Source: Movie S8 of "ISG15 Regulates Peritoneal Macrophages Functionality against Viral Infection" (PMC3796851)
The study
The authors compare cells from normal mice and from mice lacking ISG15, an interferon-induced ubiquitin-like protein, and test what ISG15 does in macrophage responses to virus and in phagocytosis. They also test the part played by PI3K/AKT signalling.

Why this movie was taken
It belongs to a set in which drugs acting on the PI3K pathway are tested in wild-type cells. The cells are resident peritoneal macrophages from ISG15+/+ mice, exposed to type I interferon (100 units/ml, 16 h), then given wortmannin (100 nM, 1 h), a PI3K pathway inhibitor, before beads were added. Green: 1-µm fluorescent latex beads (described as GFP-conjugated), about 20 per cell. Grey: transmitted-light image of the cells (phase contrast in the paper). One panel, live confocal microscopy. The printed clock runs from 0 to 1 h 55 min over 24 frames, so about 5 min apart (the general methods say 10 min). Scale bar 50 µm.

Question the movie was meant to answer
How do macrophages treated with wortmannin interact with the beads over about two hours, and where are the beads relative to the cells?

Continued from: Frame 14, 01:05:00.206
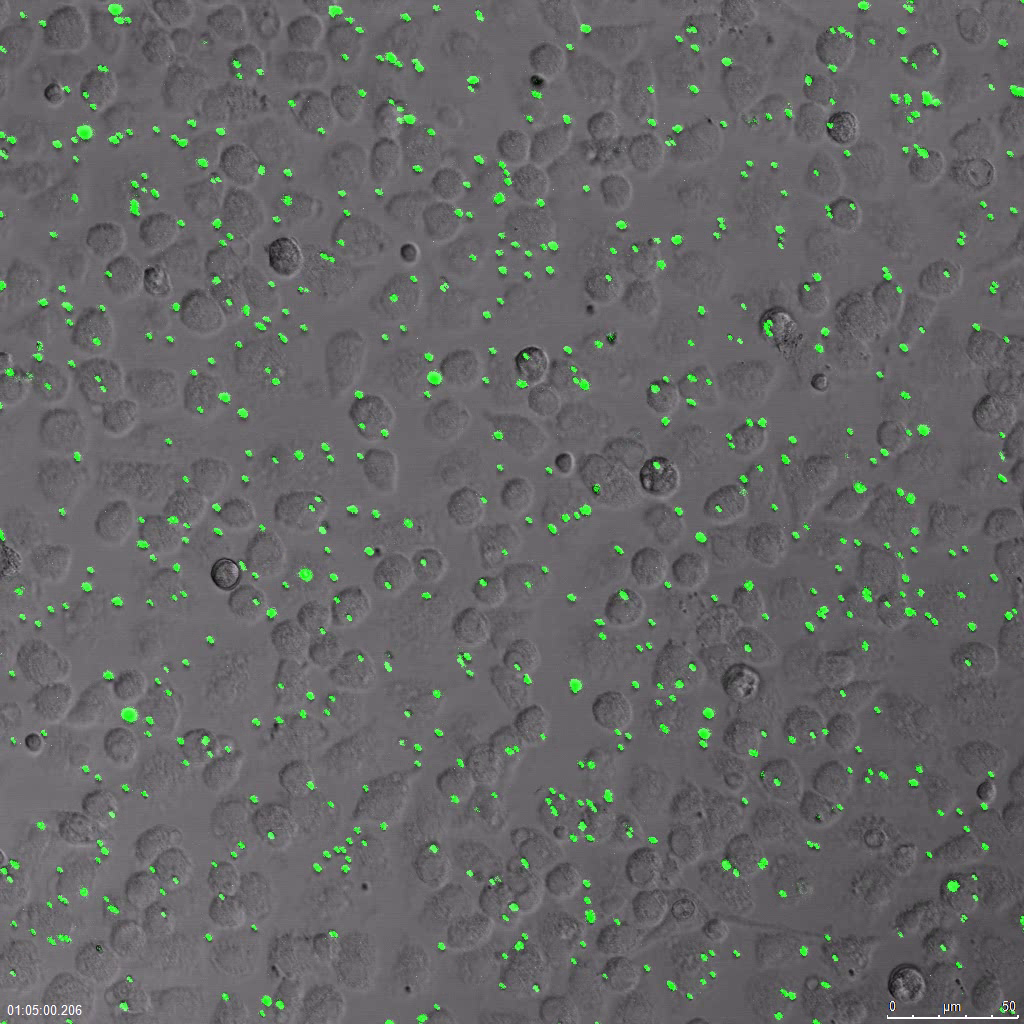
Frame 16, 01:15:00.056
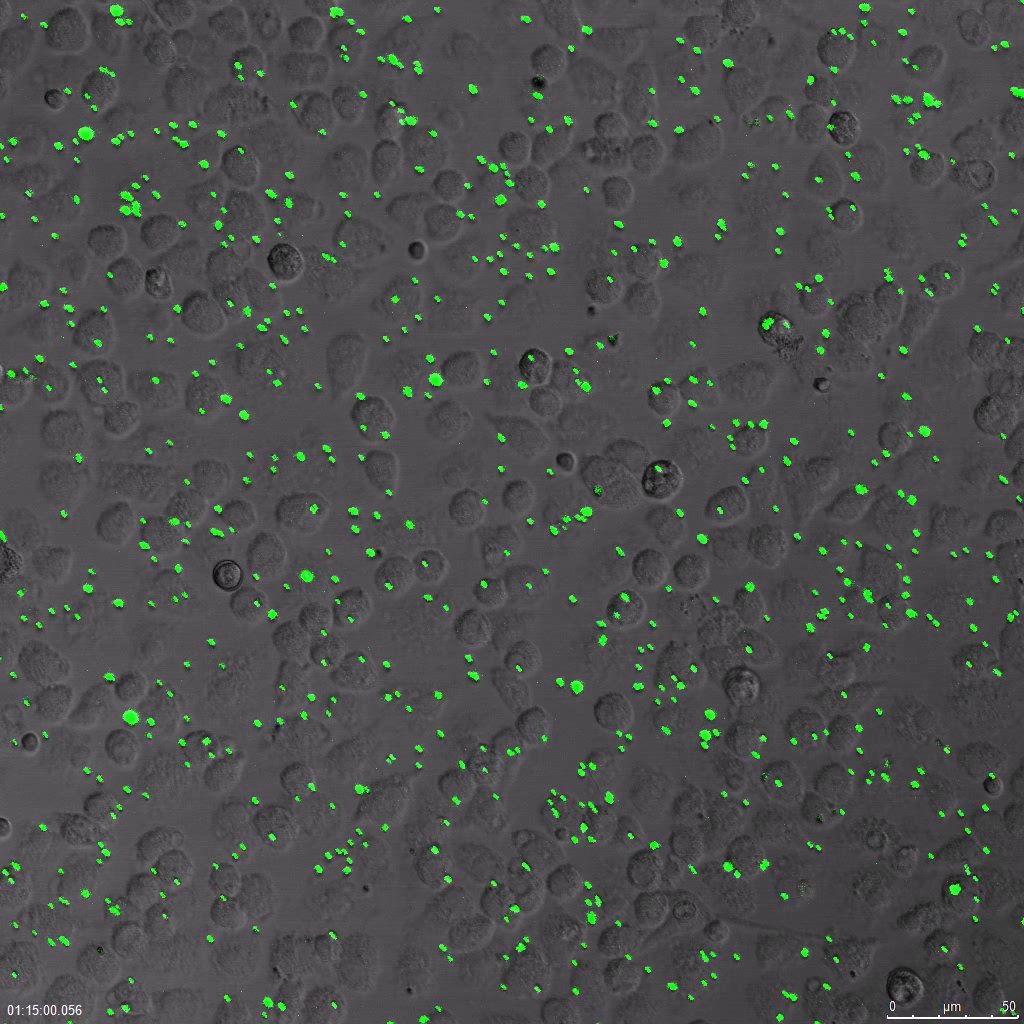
The macrophages gain more beads than they lose, with no clear inward transport; about 110 beads arrive in ten minutes against roughly 65 losses. One rounded macrophage loses the bead at its side by 70 minutes, as another appears a few micrometres away in the gap, then has one over its upper body by 75. The first bead may simply have rolled off, so that contact was probably unsealed. Three beads around a larger rounded cell keep their places, so binding is firmer on some cells.

The oval macrophage's two beads turn side by side, then form one compact signal by 75 minutes, still toward the same side of the cell. They could share a cup or phagosome, overlap in depth, or one may have left, so this does not show uptake.

The cell that contracted earlier bulges on one side at 70 minutes and is smoothly round again at 75. This looks like a bleb, which could arise from cortical contraction in a stressed or dying cell; it does not respread. One small round body shifts several micrometres one way and back, which looks like loose attachment and passive rocking rather than crawling, while the macrophages stay anchored.

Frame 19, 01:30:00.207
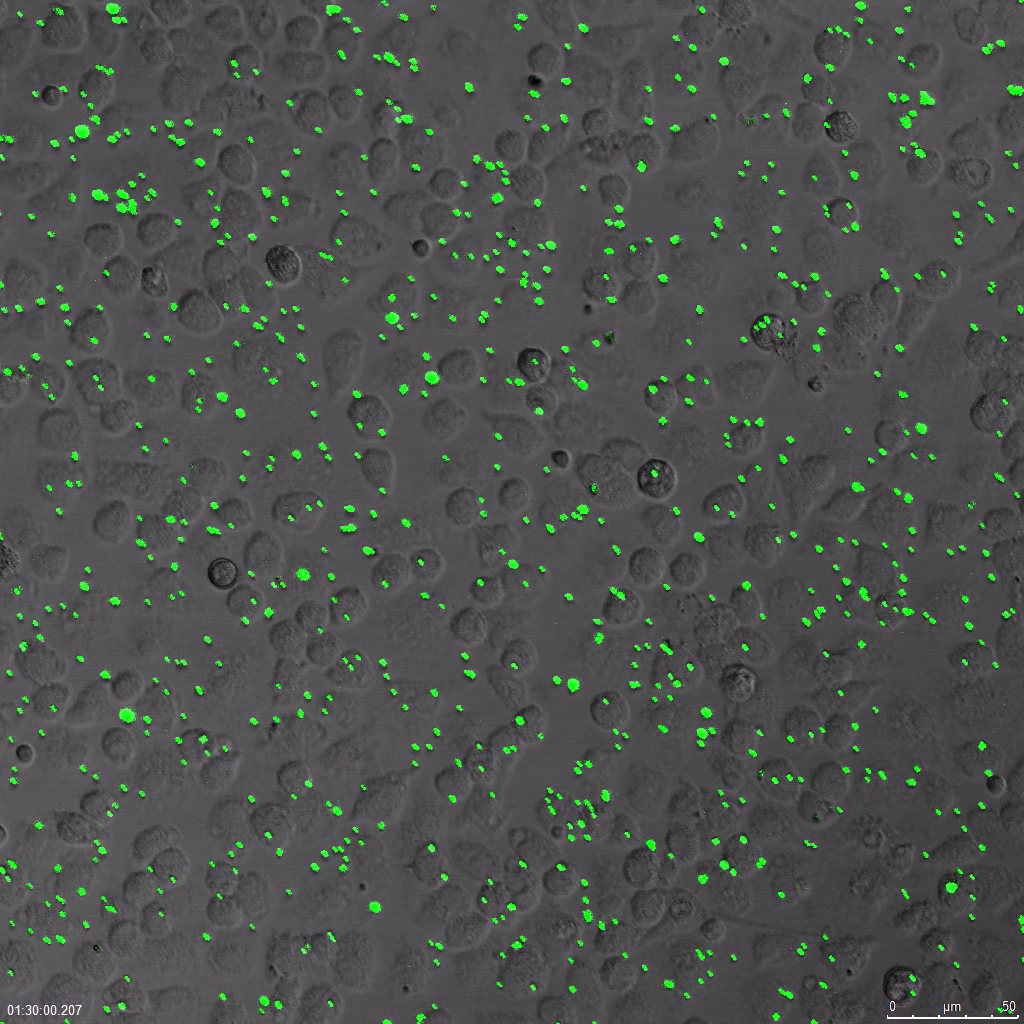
The macrophages are still gaining beads, and now more often over their bodies, but most loading still looks like deposition. One rounded macrophage acquires a bead by 80 minutes and keeps it, a neighbour gains a clump by 85, and another that was bare has one by 90. A further cell goes from bare to a small loose group by 85, perhaps a clump that broke up on landing. Large clumps also settle in gaps and beside cells.

What happens after contact still gives no clear sign of engulfment. One rounded macrophage had separate beads at its top and side; by 80 minutes two sit together at its upper edge, and they remain there at 90. Sustained hold without inward travel suggests binding with slow or unfinished closure under wortmannin, although small beads could be enclosed right at the margin. The oval macrophage's compact signal separates again into two beads by 80 minutes, making overlap likelier than a shared, tight phagosome. By 85 it has a third bead over another part of its body, which was not seen approaching from the edge and so probably landed from above.

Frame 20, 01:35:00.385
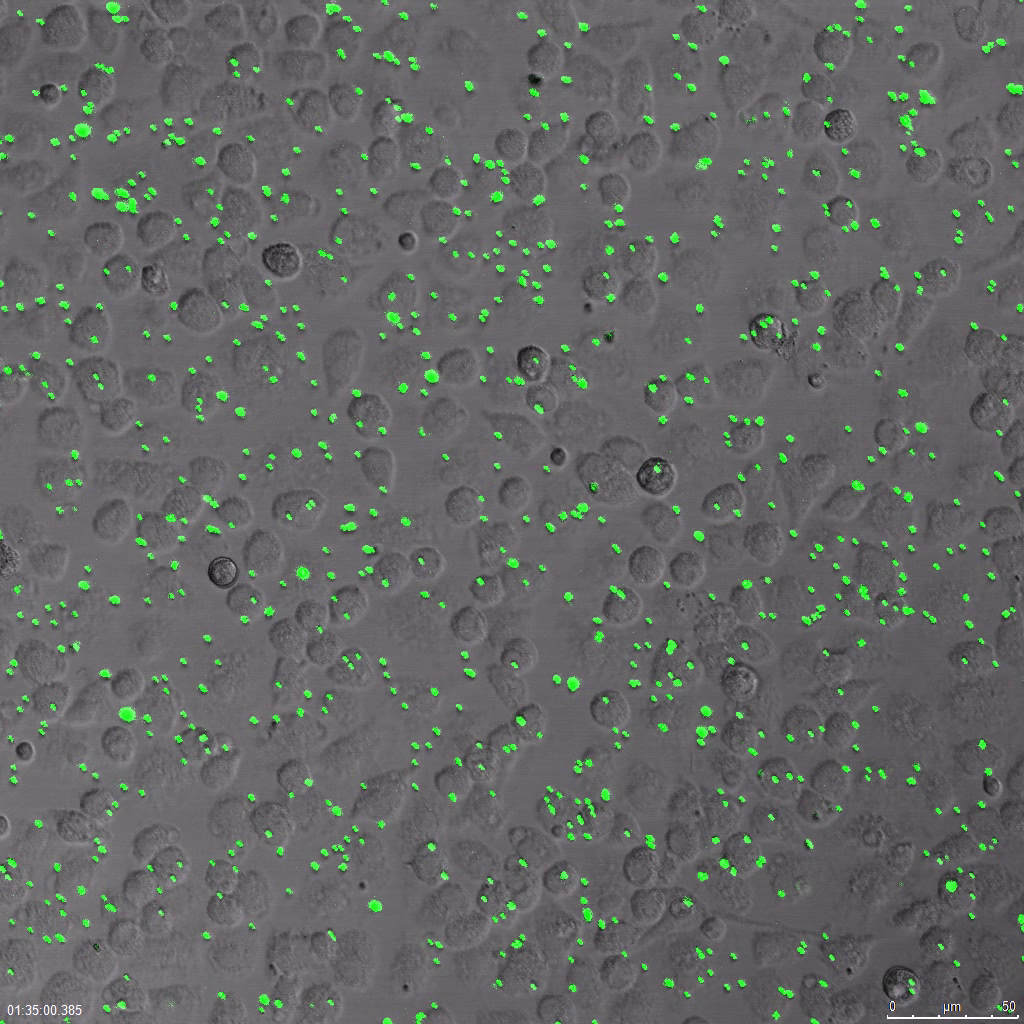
The macrophages still gain beads at 95 minutes: most seated beads hold, about 20 leave and about 40 land in five minutes. Three beads around one large rounded macrophage and the two on an upper neighbour keep their places, with no added inward travel. In contrast, a rounded macrophage loses a single bead that lay over its body, and a clump at another cell's lower edge disappears as one appears about 25 µm away. That could be the same clump rolling or a separate loss and arrival. A bead leaving a cell body suggests it was never sealed in, although a change of depth could hide it.

Only about 3% of beads now go missing per five minutes, compared with about 12% at the start, so the bead population is increasingly fixed. Some may be receptor-held or in unfinished cups, but beads stuck to the dish would raise this figure too, so loading position alone still does not show uptake under wortmannin.

One small dark round body shifts about 6 µm while the macrophages around it stay anchored, again pointing to weaker adhesion. The coarse round cells do not respread.

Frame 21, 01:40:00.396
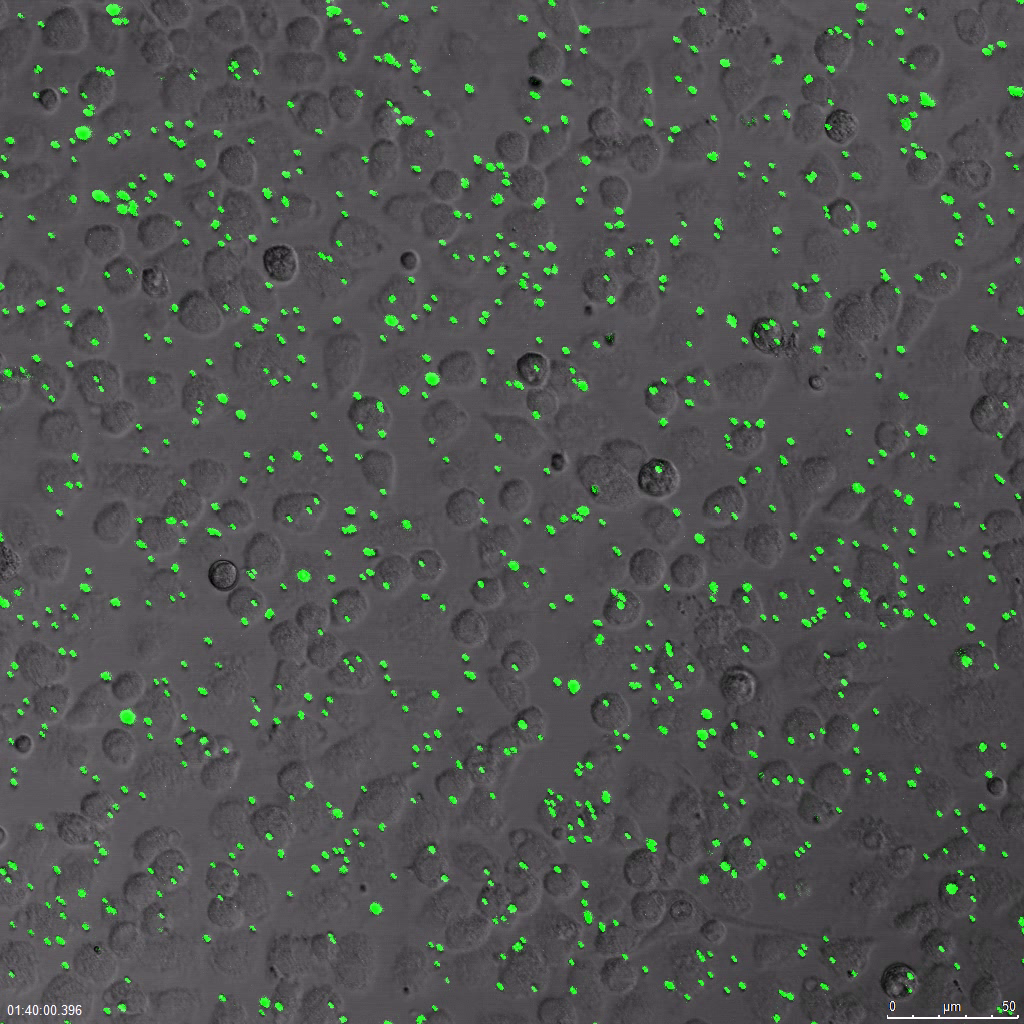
The macrophages keep accumulating beads at their surfaces, and clumps account for the clearest changes. A rounded macrophage that already carried a few beads at its edges now has a clump over its body, while a bead in the gap beside it has gone. The clump may be a fresh landing or beads that rolled across. Another clump arrives beside a coarse, already beaded cell.

One macrophage, pressed against a coarse round cell, has its bead shift about 2 µm outward, from over the lower body to the lower edge. Five minutes earlier the bead had moved slightly the other way, so this is better read as jitter of a loosely held surface bead than as directed transport; the shifting coarse neighbour may also have nudged it. The bead groups on several other rounded cells keep their arrangement, so binding persists under wortmannin without showing whether those beads are enclosed.

One small dark round body moves about 6 µm while nearby macrophages stay anchored, again consistent with weak adhesion.

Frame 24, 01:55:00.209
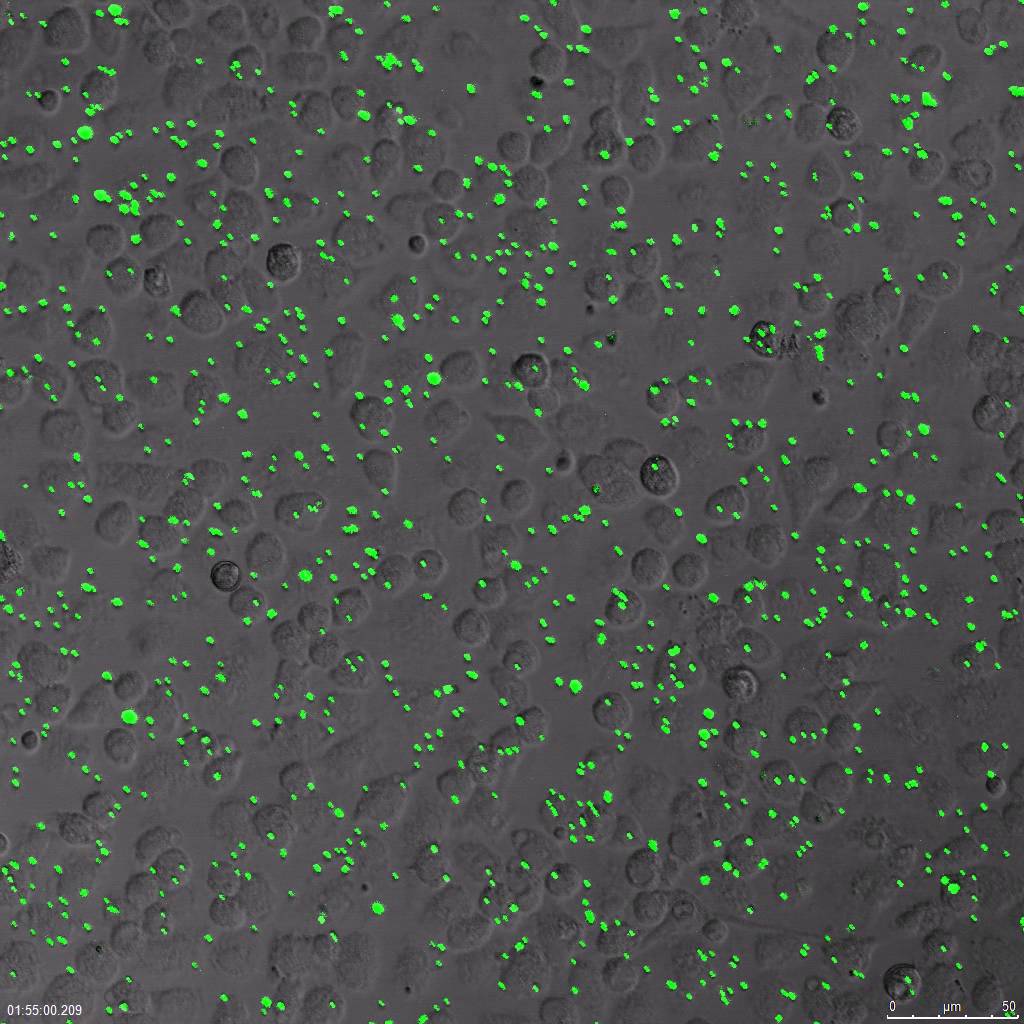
At nearly two hours, the macrophages have gained beads throughout but show no clear inward transport. Forty to fifty beads still arrive every five minutes, against about 20 that leave, only 2 to 4% of those present. A rounded macrophage has lost the clump over its body, which suggests an unsealed contact, though a change of focus could hide beads. Meanwhile, other macrophages gain beads at their edges or over their bodies, the oval cell keeps its three, and the most heavily beaded coarse round cells keep theirs.

The layer has barely moved. Rounded macrophages average little more than one bead, about a third have none, and their bead density roughly matches their surroundings, as settling without active gathering would give. In the drug-free movie of the same series, macrophages crawl, change shape and carry most of the beads over their bodies. Low PIP3 probably limits ruffling and cup extension here. In alveolar-type macrophages, wortmannin cut internalisation of bound, unopsonised latex by 59% (PMC2527561).

The movie therefore supports retained beads with little visible engulfment. It cannot exclude small beads enclosed beneath the surface, and differences in culture density or health could add to the contrast.

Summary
Resident peritoneal macrophages normally bind latex through scavenger-type receptors, push actin-driven membrane around it and carry the sealed phagosome inward. PI3K supports this: PIP3 helps complete the cup, and PI3P helps the phagosome mature. Wortmannin should weaken both steps, although 1-µm beads can be less dependent on them (size dependence: PMC4634337). At 0 min the interferon-primed macrophages formed an attached layer with few beads. Bead signals then rose almost steadily, from about 180 at 0 min to 340 at 30, 530 at 60, 690 at 90 and 820 at 115 min, mainly as settling beads and clumps landed. Around 40 to 60 arrived every 5 min and about 20 to 40 left, so the share lost fell from about 12% to 2%. Seated beads typically moved only about 0.2 µm per 5 min, while a few rolled or left, including a clump lost from a cell body by 105 min. No attached bead clearly moved to a cell centre; the nearest hint was a pair reorienting around 50 min. The macrophages hardly changed shape or place, except one that drew in from about 15 min, was a coarse sphere by 25 and never respread.

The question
The wortmannin-treated macrophages retain many beads but show little visible engulfment or gathering. Beads end at margins, over some cell bodies and, in large numbers, outside the rounded cells, over flattened neighbours or bare gaps. Rounded macrophages average about 1.3 beads at 115 min, roughly a third carry none, and their bead density is about that of their surroundings, as passive settling would give. In the drug-free, interferon-primed movie of the same series, total bead signal rises too, but cells crawl and reshape, beads move about 2 µm per 5 min with them, and most lie over cells. Cells given rapamycin behave much more like the drug-free ones. So stillness and poor gathering set the wortmannin movie apart. That fits a PI3K-dependent loss of surface activity, though these are single movies and cell density or health may differ. Nothing here tells beads on top of cells from beads inside, and beads in gaps stay put too, so staying put does not prove receptor binding.

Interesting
Beads build up in local patches, notably around one broad, spread macrophage and a group of flattened cells, from 30 to 115 min, while nearby rounded cells stay lightly loaded. Spread cells may offer more adhesive membrane, or clumps may have broken up there. Confidence is low to moderate; test by mapping bead density against membrane and scavenger-receptor stains.

One macrophage contracts by 25 min with no obvious bead load and bulges briefly at 70 min. The contraction is clear, but its cause is not. Early death is plausible; annexin V and a dead-cell dye, with bead-free, drug-free and unilluminated controls, would test it.

Coarse round cells also carry beads: one beside ragged debris gains several by 60 min and carries about five or six signals at 115, more than most rounded macrophages. Injured membranes may bind latex passively, so such cells could be miscounted as phagocytic. Confidence is moderate that beads overlie them, low on mechanism; test with viability dye, outside-bead quenching and z-stacks.

